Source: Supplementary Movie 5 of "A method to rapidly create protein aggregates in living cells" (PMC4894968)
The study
The authors engineered a fluorescent protein, AgDD, whose folding is controlled by a small cell-permeable ligand, Shield-1 (S1). AgDD is a destabilizing domain derived from human FKBP12 and fused to superfolder GFP; S1 binds and stabilizes it. They use it to study protein aggregation in living cells.

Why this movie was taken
It belongs to the part testing AgDD in a specific cell compartment. HEK293 cells stably express a nuclear version, made by fusing a nuclear localization signal to the N terminus of AgDD-GFP. S1 stays in the medium throughout; a companion movie has S1 withdrawn at 0 h. Single panel, grey-scale; the bright signal is taken to be AgDD-GFP. Live time-lapse fluorescence microscopy at 37 °C and 5% CO2. The printed clock runs from -10 to 798 min over 55 frames, so about 15 min apart on average (calculated, not stated). What 0 min marks in this movie is not stated. No scale bar is visible in the frames supplied.

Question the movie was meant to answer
With S1 present throughout, how is the nuclear AgDD-GFP signal distributed within the cells, and does that distribution change over time?

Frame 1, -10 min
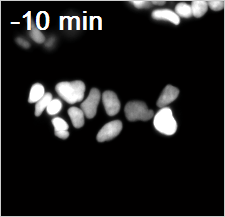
These HEK293 cells continuously make a destabilizing domain fused to superfolder GFP, with a nuclear localization signal that importins should recognize and carry through the nuclear pores. Shield-1 diffuses into the cells and occupies the FKBP12-derived pocket, holding the domain folded. Without the ligand, AgDD is designed to unfold and aggregate while the sturdy GFP stays fluorescent, so brightness reports where the protein is and clumping reports its folding state. Because Shield-1 stays present here, this movie tests whether the nuclear protein remains soluble over about 13 hours of growth and imaging, as a baseline for the withdrawal movie.

At this point the protein appears soluble and concentrated in the nuclei. AgDD-GFP fills smooth oval, bean-shaped or lobed nuclei to their edges, while the cytoplasm between these closely packed cells is nearly dark, so import and retention are working well. In the moderately bright nuclei the signal is diffuse with only faint mottling, probably from chromatin or nucleoli, and no discrete foci. The brightest nuclei are saturated, so small foci there could be hidden. Neighbours differ severalfold in brightness, probably because they express different amounts, though nuclear thickness, overlap and focus also contribute. The nuclei have interphase outlines, with no obvious mitotic cell.

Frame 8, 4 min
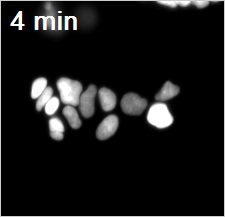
The folded reporter stays soluble and nuclear while the cells around it move. Nuclei remain diffusely filled, with only the earlier mottling and no discrete foci in those bright enough to read but not saturated, and the space between them stays dark. Passing 0 min triggers no visible clumping. Two mid-brightness nuclei dim by roughly 10-15% between 0 and 2 min, in the same step in which the whole colony jumps by about a third of a nuclear width. That points to handling or refocusing, with some change in nuclear shape, rather than bleaching or protein loss.

The cells reshape their nuclei within minutes. The dim nucleus next to the brightest one draws in its side lobe by about -2 min and becomes rounder, probably as cytoskeletal forces and neighbour contacts shift. The large lobed profile could be one irregular nucleus or two overlapping ones of unequal brightness, since its brighter part turns relative to the dimmer part. The outer nuclei also move slightly inward while the neighbouring colonies shift away at a different rate, so this is not just stage drift; contractile, loosely attached colonies could produce it.

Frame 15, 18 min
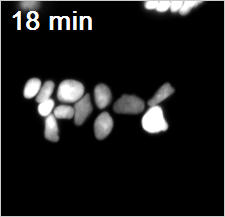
The cells keep pushing and pulling their nuclei into new shapes, while Shield-1-bound AgDD-GFP stays soluble inside them. The readable nuclei show no discrete foci and the cytoplasm stays dark, so the envelopes seem to hold the reporter through strong deformation. The contrast with the companion movie is already clear: where Shield-1 is withdrawn at 0 min, fine foci pepper the nuclei by about 12-14 min and the graininess of readable nuclei has roughly doubled by 18 min, whereas here it has not changed.

The fastest changes come at about 8-14 min and look coordinated. The large lobed profile rounds into one smooth oval as the elongated nucleus below it swings sideways and shortens, and the dim bean-shaped neighbour becomes an angular diamond wedged between them. Shifting contacts and actomyosin tension in crowded cells probably drive this. The shortened nucleus also brightens, probably because it is thicker along the light path, rather than through new protein. At the colony's other end, one nucleus narrows to a rod and, by 18 min, the brightest pushes out a small side lobe.

The smooth rounding makes two overlapping nuclei less likely; a single irregular nucleus fits better, though full overlap remains possible.

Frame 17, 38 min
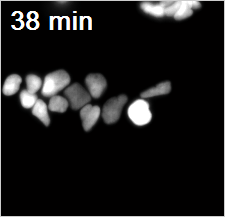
The Shield-1-bound reporter remains soluble and nuclear while the colony shifts and its cells rearrange. Several nuclei that were nearly saturated are now dim enough to read, and they show smooth filling without discrete foci, which strengthens the case for solubility. Their dimming probably reflects spreading, focus or bleaching. The dim diamond-shaped nucleus broadens into a square and fades, as expected if it flattens and thins along the light path.

Both ends of the colony shift the same way, while the middle nuclei and the rod lag behind. Relative to the middle, the crowded end therefore moves outward and the brightest nucleus and its dim neighbour move inward. Stage drift alone cannot give these unequal movements, so cell motility probably contributes; the colony as a whole does not spread. One oval nucleus becomes cleft and heart-shaped, and the dim one beside the brightest extends a lobe, probably under cytoskeletal tension.

The large nucleus now has one broad, much brighter end. This looks more like thickness or an overlapping nucleus than aggregation, so it partly revives the overlap reading. The twelve nuclei are all still present, with no visible division.

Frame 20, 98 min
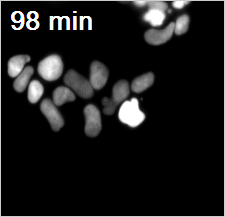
The colony spreads modestly and its cells remodel their nuclei, while Shield-1-bound AgDD-GFP stays soluble inside them. The outline enlarges by about 14% and the nuclei themselves by about 8%, while several formerly bright nuclei become longer and dimmer. Flattening would spread the same protein through a thinner layer, with bleaching or focus perhaps adding to the dimming. The finer mottling is still more like chromatin or nucleoli than aggregates.

The dim nucleus beside the brightest deforms most. It lengthens its lobe by 58 min, becomes a constricted strand by 78 min, and by 98 min most of its signal lies in an oval near the former rod, trailed by a faint, lobed tail. The nucleus is probably being pulled or squeezed between neighbours, though fragmentation is possible.

The large nucleus rounds into one evenly filled disc, so my revived overlap reading now looks unlikely. The brightest nucleus grows pronounced lobes, and a tiny spot lies just outside it from 78 min: possibly a micronucleus, fragment or small cytoplasmic aggregate. All twelve nuclei remain, without visible division.

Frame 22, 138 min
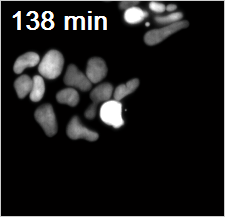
Shield-1-bound AgDD-GFP remains soluble and nuclear while the end of the colony with the brightest nucleus draws inward. The brightest nucleus and its rod-shaped neighbour move toward the other cells by almost a nuclear width while the rest of the colony barely moves, continuing their earlier inward movement, probably through cell motility or contraction. The readable nuclei show no discrete foci. A brighter band across the small bean-shaped nucleus looks more like a fold or thickness difference than an aggregate.

The dim, stretched nucleus gathers its lobed tail into a round bulb by 118 min, joined to the main body by a thin neck that is wider at 138 min. That continuity makes fragmentation less likely and fits a nucleus squeezed around its neighbour. The rod-shaped nucleus acquires a cleft, and the nucleus beyond the dim bulb becomes waisted, then bent.

The tiny spot follows the brightest nucleus without visibly growing, so it probably belongs to that cell, but its identity remains open. A larger round body travels with a bright nucleus in the neighbouring colony, possibly a micronucleus; similar bodies lie beside nuclei in the companion movie before Shield-1 is withdrawn, so they need not be aggregates. All twelve nuclei remain, without visible division.

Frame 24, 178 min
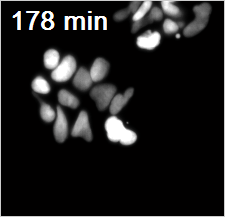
The cells pull the colony's originally crowded edge inward and compact several nuclei, while Shield-1-bound AgDD-GFP stays nuclear without discrete foci where readable. Three nuclei at that edge become smaller and much brighter, mostly by 158 min, as expected if they round up and thicken. Many other nuclei brighten by a tenth or more at the same time, so a change of focus or illumination contributes too. This recovery makes bleaching a less likely main cause of their earlier dimming.

The dim nucleus with the bulb still has its neck at 158 min, then draws the bulb into one triangular body by 178 min, after the brightest nucleus has moved away. This strongly supports squeezing over fragmentation. Meanwhile, an edge nucleus thins into a strand, then gathers into a teardrop with a faint tail, and the brightest becomes strongly bilobed.

The neighbouring colony's round body now stays beside a smaller nucleus as its brightest, newly notched nucleus moves apart, so my earlier pairing was probably wrong. All twelve tracked nuclei remain, without visible division.

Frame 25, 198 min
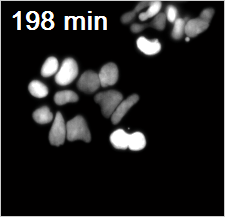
The cells spread the colony again and relax several of their stretched nuclei, while Shield-1-bound AgDD-GFP stays diffuse and nuclear, with no discrete foci where readable. Opposite flanks move apart, so this is more than stage drift; cell motility or relaxed contraction probably contributes.

The teardrop nucleus loses its faint tail and becomes a compact, slightly lobed body, supporting reversible stretching. Its three-pointed neighbour broadens and dims somewhat, consistent with flattening, while the cleft nucleus straightens into a smooth rod along the triangular nucleus, probably shaped by that contact. The brightest nucleus becomes a dumbbell with two similar lobes. Constriction of one nucleus is likely, but saturation could hide two touching nuclei; no mitotic stage is visible.

In the neighbouring colony, the notched nucleus curves into a crescent, and a dim nucleus appears drawn into two bulbs joined by a thin bridge. The round body now lies closer to the large lobed nucleus, so my pairing with the smaller one is uncertain. The tiny spot still accompanies the brightest nucleus, and all twelve tracked nuclei remain.

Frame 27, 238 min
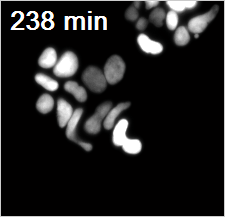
The cells near the brightest nucleus squeeze together and draw several nuclei into new shapes, while Shield-1-bound AgDD-GFP stays nuclear and diffuse, without discrete foci where readable. The three-pointed nucleus bends into a boomerang by 218 min, then thins into a brighter body with a narrow, bulb-tipped tail by 238 min. Actomyosin tension or passage around neighbours probably does this, and the soluble reporter still fills the tail.

The triangular nucleus smooths into an oval, then becomes waisted as it slides along the rod, away from the paler pair beyond. That pair broadens, revealing patches probably excluded by nucleoli. The hooked edge nucleus rounds up by 238 min. The brightest nucleus stretches one lobe but its halves stay joined.

The tiny spot is no longer visible from 218 min; loss of focus, merging or glare could explain that. In the neighbouring colony, the round body follows the large lobed nucleus, favouring that pairing. The two dim bulbs lose their visible bridge, so separation or a bridge too faint to see are both possible. All twelve tracked nuclei remain.

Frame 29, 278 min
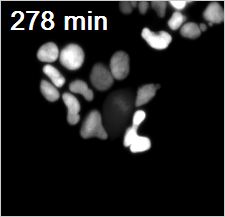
One cell has probably entered mitosis, the first sign of division here. By 258 min the dim, waisted nucleus is gone, and a much larger, fainter oval occupies its place between the neighbouring nuclei. Nuclear envelope breakdown would do this: with no barrier to hold it, AgDD-GFP spreads through the whole cell and dilutes. A faint patch persists inside at 278 min, perhaps reporter associated with chromosomes or the spindle region. Envelope rupture is less likely because no intact nucleus remains. The even spread without foci suggests the Shield-1-bound protein is freely mobile. No separation is visible yet.

The neighbours reshape as this cell enlarges. The boomerang nucleus draws in its tail to become a broad triangle, the rod becomes a wedge, and the bean-shaped nucleus pinches almost in two, then recovers. The brightest extends a lobe on a narrowing neck.

In the other colony, the brightest crescent turns knobbly and a second small body appears beside the first, possibly a bleb or micronucleus.

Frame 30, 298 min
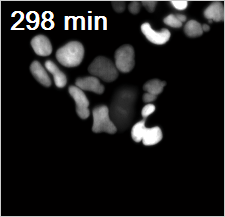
The mitotic cell is probably separating its chromosomes. At 278 min it held one faint patch, and by 298 min it has become narrower and more elongated, with two patches spaced along its long axis; the clearer one is a short bar lying across that axis. This fits two chromatid sets in anaphase or early telophase and favours chromosome association over a spindle-region pool, perhaps through the basic localization signal or early re-import. The patches are faint and diffuse, unlike aggregates, and most AgDD-GFP still fills the cell. No cleavage furrow or new nuclei are visible yet.

Around it, the wedge-shaped nucleus becomes deeply cleft into two lobes, and the broad triangle develops concave sides, probably as contacts with the elongating cell change. The brightest nucleus thins its neck to a thread but remains connected. A large, formerly near-saturated nucleus broadens and dims, revealing a rounded internal pattern, probably nucleolar. In the other colony, the knobbly crescent smooths out, so those knobs were reversible shape changes.

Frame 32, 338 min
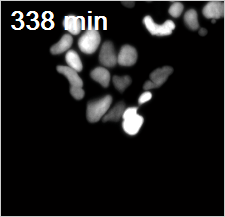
The mitotic cell has produced two daughter nuclei, and both have recaptured the reporter. By 318 min the faint whole-cell signal is replaced by two small, smooth nuclei, one at each earlier patch, with only slight haze around them. Reformed envelopes and resumed importin-driven import would do this within about 20 min. The pair confirms division over envelope rupture and raises the tracked count to thirteen; a cleavage furrow is not resolved. AgDD-GFP went from nucleus to whole cell and back without discrete foci, good evidence that the Shield-1-bound protein stays soluble and importable.

By 338 min the upper daughter nucleus is heart-shaped and its sister is a narrow triangle pressed against the brightest nucleus. Both remain dim, as expected from a dim parent sharing its protein.

The far flank moves inward, and its waisted nucleus shortens into a bright oval, probably by thickening. The brightest nucleus compacts its main lobes but keeps its thread. In the other colony, the crescent kinks sharply, then reopens with knobs, so its remodelling recurs.

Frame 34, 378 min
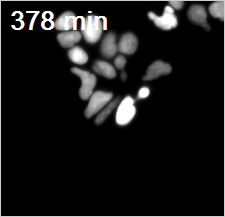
The upper daughter nucleus is probably squeezing through a tight gap toward the paler pair, carrying soluble AgDD-GFP with it. By 358 min it has a brighter, rounded leading part and a dim, angular rear; by 378 min most of its signal fills a round body, joined by a very faint neck to a small, dim remnant. The front probably brightens because it thickens as nuclear contents move forward. Fragmentation remains possible. Its sister flattens into a thin rod between two larger nuclei, showing how strongly neighbours mould these young nuclei.

The brightest nucleus smooths into an oval but keeps its threaded bulb, while the waisted edge nucleus bends and draws out a tapered arm.

In the other colony, the second, larger round body, which appeared at 258 min beside the dim oval nucleus, becomes a tail continuous with that nucleus by 378 min. It is therefore probably a tethered nuclear bleb rather than a micronucleus, though overlap is possible. The first, smaller body stays beside the large lobed nucleus toward the edge of view, so that pairing still holds and its identity remains open. The bright crescent compacts and grows two knobs.

All thirteen tracked nuclei remain, without discrete foci where readable.

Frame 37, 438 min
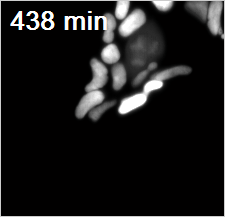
The paler pair of nuclei has probably broken down together inside one binucleate cell, whose mitosis now looks abnormal. By 398 min both are replaced by a single large, faint oval that holds about 75-90% of the pair's combined signal, too much for either nucleus alone. One shared cytoplasm therefore fits best and I should not have treated them as two cells, though two overlapping mitotic cells remain possible. The faint central patch becomes angular and branched by 418 min, then resolves into three separated patches by 438 min. Extra centrosomes in a binucleate cell could build a tripolar spindle that pulls chromosomes into three sets, but no poles or cleavage are visible. As in the first division, AgDD-GFP spreads without discrete foci, and the patches are too diffuse to look like aggregates.

The upper daughter nucleus stays joined at its neck but shifts most of its signal back into the opposite lobe, which argues against fragmentation. Beside it, the brightest nucleus thickens its neck and enlarges its bulb, while the dim outer nucleus stretches into a slender rod, probably under tension in this crowded region.

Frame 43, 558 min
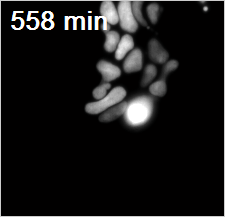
The abnormal mitosis has yielded three daughter nuclei, strengthening the tripolar-spindle explanation. By 458 min each former patch has become a small nucleus holding AgDD-GFP again, and the haze largely clears by 478 min. The three then separate and later broaden. A persistent speck near one, from 478 min, joined by a second faint one by 558 min, may be a micronucleus from a mis-segregated chromosome, or a small aggregate.

The brightest cell is now losing its nuclear confinement. At 478 min its nucleus is still bilobed but faint signal extends beyond it; by 498 min the lobes are gone, leaving a saturated core in a glowing, tapered cell that rounds up by 558 min. Loss of the nuclear shape followed by rounding fits entry into mitosis, with the first leak marking early envelope opening. Rupture at the strained neck is possible, since the two look alike at first in other NLS-GFP cells (PMC5896979), but those ruptured nuclei re-import the reporter as the envelope is repaired, and no nucleus rebuilds here. Death is also possible, although no blebs or fragments appear. Saturation would hide aggregates there.

An edge nucleus squeezes out a large lobe on a faint neck, while its neighbour's small bud disappears by 538 min. The other readable nuclei remain diffuse.

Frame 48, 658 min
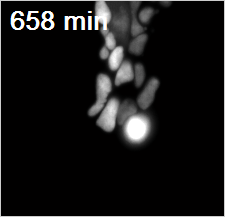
Another cell, toward the neighbouring colony, has probably entered mitosis. Its nucleus is still a bright oval at 638 min, but by 658 min a much larger, faint area with a weak central patch replaces it, as in the earlier divisions. Envelope rupture remains possible because the cell looks tapered, not round. AgDD-GFP again disperses without discrete foci.

The brightest cell becomes a compact sphere without dividing or rebuilding a recognizable nucleus. Its bright area has stayed nearly constant since 498 min and it has not blebbed or broken up, so a prolonged mitotic arrest fits better than shrinkage or death. Its outline is smaller than the newly dispersed cell's, probably because it has rounded up more fully. Saturation still hides whether its protein is soluble.

Elsewhere, two constricted nuclei recover. The dumbbell opposite the rod draws its neck in, wrinkles by 618 min and smooths into one elongated body; the edge nucleus widens its neck but keeps creases, probably folds in slack envelope. The long rod bends into an L, then broadens into a wedge. Near the colony's junction, a nucleus's small bud becomes a distinct body, perhaps still tethered.

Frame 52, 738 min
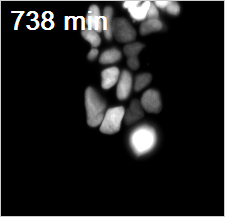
The tapered cell toward the neighbouring colony has divided normally, so envelope rupture, left open in my last note, is now unlikely. Its central patch becomes a crosswise bar by 678 min, fitting a metaphase plate, then separates into two patches by 698 min. By 718 min two round nuclei have recaptured most AgDD-GFP, showing that import resumes within about 20 min, again without discrete foci. By 738 min one daughter is probably the nearby oval; crowding makes its sister uncertain.

The deformed nuclei also recover. The creased edge nucleus absorbs its lobe into a smooth wedge, and a neighbour's parallel lines at 718 min vanish by 738 min, supporting reversible envelope folds over aggregates. A dim nucleus near the division pinches into an hourglass by 698 min and looks almost double at 718 min, but its halves remain joined at 738 min.

The brightest cell becomes slightly pointed but keeps its size and neither divides nor rebuilds a visible nucleus, still favouring prolonged mitotic arrest over death. In the other colony, a saturated, knobbly nucleus comes into view, probably the earlier crescent.

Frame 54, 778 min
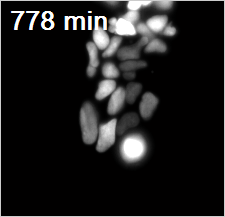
The neighbouring colony presses into this one, and the nuclei caught between them flatten while Shield-1-bound AgDD-GFP stays diffuse, without discrete foci where readable. Most nuclei move the same way by about half to three-quarters of a nuclear width, so much of the apparent advance is shared movement or stage drift. The brightest cell and the nucleus beside it at the opposite end move less, which suggests some real compaction. The hourglass nucleus turns its larger half crosswise by 758 min and stretches it into a horizontal bar by 778 min, with a narrow dark gap before its small lower lobe. The neck is no longer visible, so the lobe may have pinched off, or a thread too thin to see may remain. The dim nucleus above it flattens too, then pushes a bulb-tipped arm toward the other colony, probably into a gap between cells.

An edge nucleus narrows and regains a lengthwise crease, probably a fold. The brightest cell loses its point and rounds up without rebuilding a visible nucleus, still favouring prolonged mitotic arrest. The knobbly nucleus seems to compact into a smoother body, though crowding makes its identity uncertain.

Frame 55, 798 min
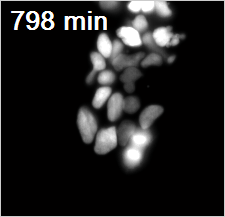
The brightest cell is probably finishing a greatly prolonged mitosis. Its single saturated sphere at 778 min becomes two similar bright bodies by 798 min, each with a dense core in a shared glow, as expected if two daughters are separating and re-importing AgDD-GFP. This strengthens the arrest reading, although a dying cell breaking in two remains possible. The delay of about five hours after confinement was lost is far longer than in the other divisions; its high reporter load might contribute, but this is a guess.

The hourglass nucleus rounds its bar back up and its small lobe is again broadly continuous with it, so pinching off is unlikely. The dim nucleus above draws in its bulb, while the edge nucleus pulls its lower lobe into a thin tail.

In the neighbouring colony, a bright oval nucleus becomes knobbly beside clustered small bodies, suggesting blebbing or early fragmentation; saturation could hide aggregates there. Elsewhere, readable nuclei end the movie diffusely filled, without discrete foci, as expected for stable, Shield-1-bound protein.

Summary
HEK293 cells import AgDD-GFP through its nuclear localization signal, while Shield-1 is expected to hold its domain folded. From -10 min the reporter diffusely fills interphase nuclei and leaves the cytoplasm dark. The cells crowd, spread and migrate, squeezing nuclei into lobes, strands and dumbbells that often recover, as when a stretched nucleus re-gathers by 178 min.

When the envelope opens in mitosis, the reporter spreads through the cell, then import recaptures it. One cell disperses it by 258 min and has two daughter nuclei by 318 min; another runs from 658 to 718 min. A pair of nuclei breaks down together by 398 min and yields three nuclei from 458 min, probably through a tripolar spindle. The brightest cell loses nuclear confinement at about 478-498 min, stays a sphere of nearly constant size, and becomes two bodies only by 798 min. This suggests a prolonged mitosis, though death is possible. Late on, the neighbouring colony crowds in, and one of its bright nuclei looks blebbed or fragmenting.

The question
With Shield-1 present, AgDD-GFP is nuclear and diffuse in the readable interphase cells, from -10 to 798 min, with only faint mottling that probably reflects chromatin or nucleoli. No progressive clumping appears. The main change is temporary: mitotic cells release the reporter (258-298, 398-438 and 658-698 min) and daughter nuclei recapture it (318, 458 and 718 min) without obvious aggregates.

The companion movie shows what clumping would look like. With Shield-1 withdrawn at 0 h, fine nuclear foci appear by about 12-14 min and coarsen over hours. Local brightness variation inside readable nuclei rises there from about 0.11 to 0.25 by 18 min and 0.3 by 98 min, but shows no lasting rise here, mostly 0.10-0.14. The comparison supports Shield-1 as the cause, from one field each. Saturation still hides the brightest nuclei, and a few specks (78-198 min, and from 478 min) are unidentified. Larger round bodies beside nuclei also occur in the companion movie before withdrawal, so they need not be aggregates.

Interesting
First, two neighbouring nuclei enter mitosis together and give three nuclei (398-558 min). The mitotic cell holds most of the pair's combined signal, as a binucleate cell would. Extra centrosomes could then build a tripolar spindle; I am moderately confident. In other tetraploid cells, loss of p53 function impairs centrosome clustering and raises multipolar mitosis (PMC3208627), and HEK293 cells carry adenoviral E1B-55k, which binds p53 (PMC8701144). Membrane, centrosome and chromosome labels would test it, and would show whether the daughters are aneuploid.

Second, the brightest cell takes about five hours from lost confinement to two bodies, against about one hour from dispersal to new nuclei in the other divisions. High reporter load, light damage or a spindle checkpoint delay could contribute. With one cell, confidence is low. Labelled histone and a death marker, with mitosis timed against expression and light dose, would separate these.

Third, interphase nuclei undergo strong, often reversible deformation while apparently retaining the reporter. The deformation is clear, but its cause is a guess: actomyosin tension, crowding, or soft envelopes with little lamin A/C. Inhibiting myosin, varying cell density or raising lamin A/C, with an envelope marker, would test this and reveal brief ruptures.

